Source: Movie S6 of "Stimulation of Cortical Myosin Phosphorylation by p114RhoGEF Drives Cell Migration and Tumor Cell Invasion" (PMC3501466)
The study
The authors use siRNA to deplete activators of the small GTPase RhoA (the exchange factors p114RhoGEF and GEF-H1) in cultured human cells, and test what each does in the migration of epithelial sheets and of single tumor cells on different 2D surfaces and inside 3D matrices.

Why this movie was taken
It belongs to a set of three 3D recordings (control, p114RhoGEF and GEF-H1 siRNA); this one is the GEF-H1 siRNA condition. The cells are MDA-MB-231, an invasive human breast cancer line, plated on Matrigel and then covered with a further layer of Matrigel. Filming at 37°C began about 16 hours later. Single grey transmitted-light panel with no fluorescent marker; 5x objective. 79 frames over 12 hours, so roughly 9 min per frame (calculated). No clock or scale bar is visible in the first and last frames, and the pixel size is not given.

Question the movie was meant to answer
How do cells transfected with GEF-H1 siRNA look and move within a 3D Matrigel matrix over 12 hours?

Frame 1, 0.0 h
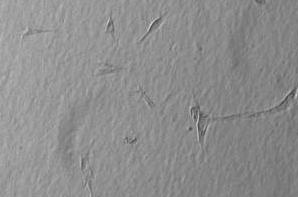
These breast cancer cells are embedded between two layers of Matrigel, a laminin- and collagen IV-rich matrix, and must pull or squeeze themselves through it. In such cells, Rac- and Cdc42-driven actin assembly generally extends protrusions, integrins grip the matrix, and RhoA, through ROCK and myosin II, powers contraction that moves the body and retracts the rear. High RhoA-driven contractility can also favour rounded, amoeboid movement, while lower contractility often favours elongated, mesenchymal movement. GEF-H1 activates RhoA and is held inactive on microtubules until released. Its depletion tests whether this particular activator is needed for shape and movement in 3D; p114RhoGEF could still supply RhoA activity.

After about 16 hours in the gel, most cells are already polarised and spindle-shaped, with tapered processes pointing in different directions, so they share no obvious migration axis. Elongation therefore does not fail under this siRNA, although knockdown in each cell cannot be seen. Toward one side, a small cell group is joined to a body at the field's edge by a very long, thin strand, possibly a stretched process or unretracted tail, though aligned cells or a matrix track are alternatives. One compact, irregular object may be a rounded cell or debris. Movement cannot be judged yet.

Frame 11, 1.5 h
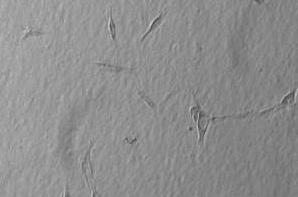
The cells are remodelling their protrusions much more than they are moving their bodies. The cell nearest the upper left keeps its long process until 0.9 h, pulls most of it in by the next frame, about 9 min later, and partly re-extends it, while its body stays in place. So a fast retraction is still possible under this siRNA, probably through adhesion release and residual myosin contraction. The two-pronged cell above the central spindle draws its prongs together into one slender process by about 1.2 h, then reaches a thin process toward the spindle, which has lost its own small fork. One of the lower cells pushes out a thin new process. Another process or cell enters from the lower edge.

The long strand thins and develops a faint break, while the cell at the field's edge becomes more compact. Neither side visibly recoils, so the strand is probably held to the matrix along its length. Two processes meeting end to end now fit better than one stretched tail, though part of it could have gone out of focus.

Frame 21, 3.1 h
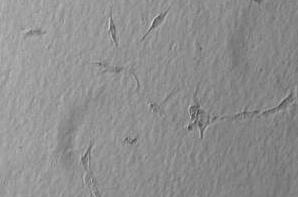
The cells can still contract quickly and strongly in 3D despite the GEF-H1 siRNA. The central spindle, fully stretched at 1.8 h, collapses by the next frame, within about 9 min, into a compact body near its lower end. It stays rounded until about 2.6 h, then becomes irregular and puts out a faint process. Actomyosin contraction with adhesion release would explain this. In this cell line, GEF-H1 siRNA reduces the rounding caused by microtubule loss (PMC7399486), so p114RhoGEF or leftover GEF-H1 may be activating RhoA here. Brief mitotic rounding is possible, but no daughter pair is visible. The thin process from the cell above, nearly straight and reaching toward the spindle at 1.8 h, is left bowed, as if it lost tension when the spindle collapsed.

The upper-left cell repeats its cycle: it stays stretched until 2.9 h, then collapses by 3.1 h with no clear travel. The cell group extends a new side process onto a small immobile object beside it by about 2.6 h. A second body enters behind the lower cell. The strand breaks again at 2.8 to 2.9 h, with its two ends slightly offset, before it looks continuous at 3.1 h, which favours two separate processes touching.

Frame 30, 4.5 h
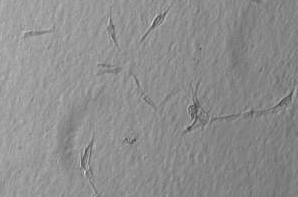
The collapsed central cell rebuilds its polarity, so its contraction was reversible. From the compact state at 3.1 h it becomes a short spindle by about 3.5 h, then lengthens along nearly its old axis while its body moves back up toward its earlier place. Persisting adhesions or a matrix track probably guide this regrowth, with Rac- and Cdc42-driven actin pushing the tips. No daughter appears, which weakens the mitosis explanation. The bowed process above it stays curved until 4.0 h and thickens almost to a small cell body, then straightens and lines up end to end with the spindle by 4.5 h. Restored tension could straighten it, but the thickening also suggests a second cell sharing this axis, so two cells may now touch or overlap here.

Protrusion turnover continues elsewhere. The upper-left cell extends a thin process from its inner end until about 4.3 h, with little body travel. The cell group loses its downward spike by 3.2 h, thickens its side process and pushes it past the small immobile object, and extends two thin upward ones. The lower cells draw in from the field edge by 4.0 h, then a thin process reaches back. The long strand persists as the edge cell's body thickens.

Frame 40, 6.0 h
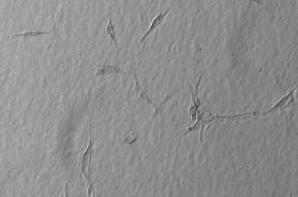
The upper-left cell pulls in its inner process again without moving its body, so its contraction is not being converted into travel. The process is long at 4.9 h and gone by the next frame at 5.1 h, the third such collapse after those at 1.1 and 3.1 h. The outer tip then extends, but only about as far as it reached near 2.4 h, and the inner end starts to regrow. Firm grip at the outer end with release only at the inner one would give this stretching and shortening on the spot.

The material along the central axis becomes one long outline, and its thick part shifts from the lower end toward the upper part. This may be one body moving or the upper partner overlapping it. Its lower tip reaches a thin line lying between it and the cell group by 6.0 h. That line has been there since the start and does not visibly move, so it is probably a fold or fibre in the gel, or an inactive process, and not a cell responding to contact.

The cell group grows a new downward process by 5.2 h. From about 5.5 h the strand shows a small gap beside the edge cell, again favouring two abutting processes. The lower companion cell shortens, then draws back toward the field edge, while the upper spindles stay in place.

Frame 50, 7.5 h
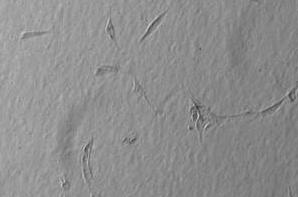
Whole cells are now travelling in this gel, though unevenly. At the lower edge, a thin process seen at 6.0 h is followed by its body around 7.2 h, which enters the field and is compact with short protrusions by 7.5 h. This fits protrusion and grip followed by contractile pulling of the body, so enough contractility probably remains despite the GEF-H1 siRNA. The upper-left cell, by contrast, stays where it is: it collapses within one frame at 6.5 h, re-extends its inner end, then withdraws its outer end.

The cell group loses its long upward process by about 7.1 h, then pulls in its thick side process between 7.4 and 7.5 h. The small object that process had covered stays behind in the place it has held since the start, so it is not a torn-off piece of the cell, and the grip on it was released quickly. The edge cell resolves into a spindle along the strand and a compact body behind it, probably two cells moving apart; division is less supported. The spindle closes much of the strand's gap. The central spindle stays elongated, with its lower tip resting at the immobile thin line.

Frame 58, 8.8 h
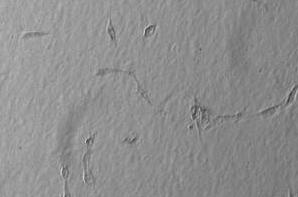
The cells keep contracting quickly, and they also exchange contacts, so GEF-H1 siRNA has not frozen shape change in 3D. The right-hand upper spindle, stable for hours, shortens slightly by 8.6 h, then collapses into a compact body by 8.8 h. Residual RhoA-myosin contraction with adhesion release would do this; early mitotic rounding is also possible, and the coming frames should distinguish them.

The short cell above the central spindle extends a process that reaches the spindle's upper end by about 8.2 h. The spindle then withdraws its lower tip from the thin line below it, which stays still. The spindle was therefore either only weakly attached there or let go before it could pull the line along.

The newly entered lower cell advances modestly, trailing a thin process, perhaps an unreleased rear. The longer lower cell body splits into a compact upper part and a lower part joined by a thin neck, probably two overlapping cells separating. The edge body elongates behind its partner, while the cell group's process shortens, reopening the strand's gap and further favouring separate processes. The upper-left cell stretches and shortens again.

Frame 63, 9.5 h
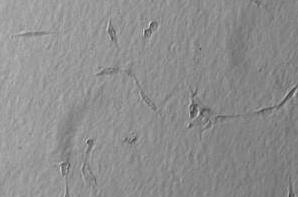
The right-hand upper cell divides, so its collapse at 8.8 h was mitotic rounding rather than a migratory contraction. It becomes nearly spherical by 9.1 h, stays so through 9.4 h, and is two touching daughters by 9.5 h. Metaphase probably occupied the round phase. In other cells, cleavage needs RhoA activated mainly by Ect2 to drive the myosin ring, and GEF-H1 also contributes; here any GEF-H1 loss did not block furrowing, though abscission cannot be judged yet.

Behind the lower entrant, a second thick body comes up along the trailing process by 8.9 to 9.1 h, meets the entrant and draws back by 9.5 h. This is probably another cell following and letting go, so the process may be that cell's and not the entrant's own tail. The entrant broadens its front but advances little.

The central spindle pushes its lower tip back toward the immobile thin line by about 9.1 h, and its thick body lies lower by 9.5 h. The cell group retracts its downward spike between 8.9 and 9.1 h while extending an upward process that later forks. The two edge cells elongate and overlap, then align end to end. The upper-left cell collapses once more at 8.9 h and lengthens again.

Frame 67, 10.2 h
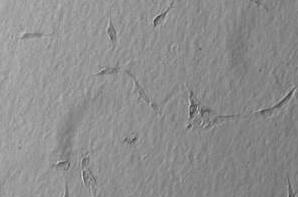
The daughters of the recent division re-enter the migratory state almost at once, so mitotic exit and respreading proceed under this siRNA. They put out tips by 9.7 h and by 9.8 h form one drawn-out chain lying along the mother's former axis, with its lower tip back where hers had ended. Renewed Rac-driven protrusion and integrin grip would produce this, guided perhaps by a track or adhesion remnants she left. By 10.2 h the lower process is withdrawn and the bodies shift toward the opposite tip. The daughters overlap too closely to tell whether abscission is complete.

The lower entrant turns sideways, extending a new process, while a gap opens between its body and the process below. That process probably belongs to the follower that touched it at 9.1 h, so this looks like two cells losing contact, although a thinned or broken tail is possible. The upper part of the longer lower body rounds at its tip, then pulls back against its partner, so the separation noted at 8.8 h was reversed.

The upper-left cell collapses by 9.8 h and re-extends. The central spindle's lower tip again reaches the immobile line, and the edge cells merge into one smooth outline.

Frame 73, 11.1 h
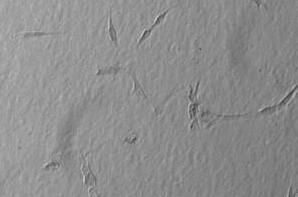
The two daughters now move apart along their shared axis, each probably protruding and gripping the matrix at its outer end while the link between them is drawn out. They regrow the lower process from about 10.5 h, again along the mother's axis, stretch into a long chain by 10.6 h, and by 11.1 h are two distinct bodies joined by a thin neck, with their centres about twice as far apart as at furrowing. That neck could be a midbody bridge or simple contact, so abscission is still unproven.

The material on the central axis separates into a wedge-shaped upper body, about where the thickened bowed process lay at 4.0 h, and a small lower piece joined to it by a thin tail. Either one cell is retracting toward its upper end, leaving a remnant, or two cells that had overlapped are parting. The thin line at the lower tip remains unmoved.

The lower entrant moves sideways a modest distance, while the process at the field edge disappears by 10.6 h without following it, as expected if the other cell has withdrawn. The cell group extends two upward prongs and lengthens its strand process toward the edge cells, which again show two bodies.

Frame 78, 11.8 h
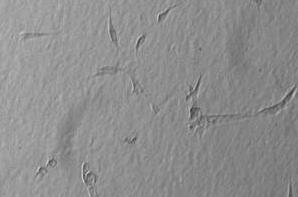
The two daughters finish pulling apart and become separate migrating cells. Their neck is still drawn out at 11.4 h, breaks from view by about 11.7 h, and a clear gap separates the tapered bodies by 11.8 h. Opposed traction at their outer ends probably broke the link. Abscission roughly two hours after furrowing is likely, so GEF-H1 siRNA did not visibly block separation here, though a bridge too thin to resolve could remain.

The cell group also sheds a member: its upward prongs detach from the main body between 11.4 and 11.7 h and become an oblique, branched spindle. The forked process described earlier was therefore probably another cell. The group's strand process broadens and again meets the edge cells.

The lower entrant stretches sideways, then resolves into two compact bodies by 11.7 h. Without a clear spherical phase beforehand, overlapping cells parting seems as likely as division. In the neighbouring pair, the lower cell rounds by 11.7 h, possibly entering mitosis, while its partner extends and then shortens beside it.

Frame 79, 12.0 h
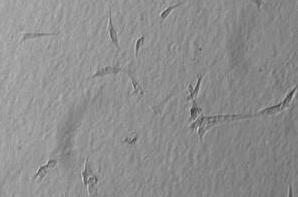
The cells are still reshaping quickly as the recording ends. The two compact bodies from the lower entrant lose their rounded outlines and elongate into one irregular chain with a tapered outer tip. This rapid respreading resembles that of the earlier daughters and makes division somewhat more plausible, but without a spherical phase, overlapping cells remain possible. In the neighbouring pair, the rounded cell stays compact, so mitosis is unresolved, while its partner sends up a thin process.

The cell group gathers its ragged lower margin into a new downward spike, and the branched spindle comes back into near contact with it, so its separation was not lasting. The edge cells again show two bodies. The upper daughter shifts slightly further from its sister.

Over 12 hours, these GEF-H1 siRNA cells elongate, retract, and in at least one case divide, but most make little net progress. Residual GEF-H1 or other RhoA activators probably support the contractions; whether migration is impaired requires comparison with control.

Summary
In Matrigel, these breast cancer cells probably extend processes by Rac- and Cdc42-driven actin assembly, grip through integrins, and retract by RhoA-myosin contraction. Nothing molecular is labelled, so these roles come from other work. Under GEF-H1 siRNA, most cells are already spindle-shaped at 0 h and remain so. The central spindle collapses within about 9 min near 2 h, then re-extends along nearly the same axis by 4.5 h, so strong contraction is possible and reversible. The upper-left cell pulls in its inner process again and again, usually within one frame (about 1.1, 3.1, 5.1, 6.5, 8.9 and 9.8 h), and regrows it each time, with no clear net travel. One cell enters from the lower edge around 7.2 h, is touched by a follower near 9 h, and later moves sideways. The right-hand upper cell rounds at 8.8 h, divides by 9.5 h, respreads within about 20 min, and becomes two clearly separated cells by 11.8 h. The cell group keeps exchanging processes and contacts. Activity is therefore high, but most cells travel little.

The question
Partly answered. GEF-H1 siRNA cells look mostly elongated, with one or a few thin processes, and round up only occasionally (0, 4.5 and 12.0 h). They extend and retract continually, yet most stay near their starting places; the upper-left cell and neighbouring upper spindle are clear examples at 0 and 12.0 h. Larger displacements are the lower entrant (8.8 to 12.0 h) and the daughters separating (10.2 to 12.0 h). Little travel is not special to this film. In the matching control film the cells are also mostly elongated, and in both films roughly half of the area covered by cells is still covered 11 h later; in the p114RhoGEF siRNA film it is only about a quarter. With one field per condition and different cell densities, this neither shows nor excludes an effect of GEF-H1 loss. Knockdown measurements and tracking of many cells are needed. Movement in depth is also poorly seen.

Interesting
1. The upper-left cell stretches and collapses on the spot at least six times in 12 h, at intervals of about 1 to 2.5 h. In U2OS cells, GEF-H1 concentration controls local pulses of Rho activity and contraction (PMC7710677), so repeated collapse under GEF-H1 siRNA suggests another RhoA activator, residual GEF-H1, or a mechanical cause such as adhesions failing under load. The repetition is clear, the cause unknown. RhoA and paxillin reporters, with collapse counts in control cells and under ROCK inhibition, would test this.

2. Cells regrow along old axes: the collapsed central cell (3.1 to 4.5 h), and the daughters, which re-extend along their mother's axis with the lower tip back where hers ended (9.8 to 10.6 h). Retained adhesions or a matrix track may act as memory. The regrowth is clear, the mechanism uncertain, and on the central axis a second overlapping cell may contribute. Labelled laminin, paxillin imaging and matrix protease inhibition could separate these.

3. The dividing cell rounds, furrows and respreads, and its daughters pull apart roughly two hours after furrowing. Either GEF-H1 is dispensable here, perhaps because Ect2 suffices, or enough remained. Division is near certain, but abscission is only likely. A fluorescent siRNA tracer with GEF-H1 staining, midbody and RhoA activity reporters, and timing against controls would test this.

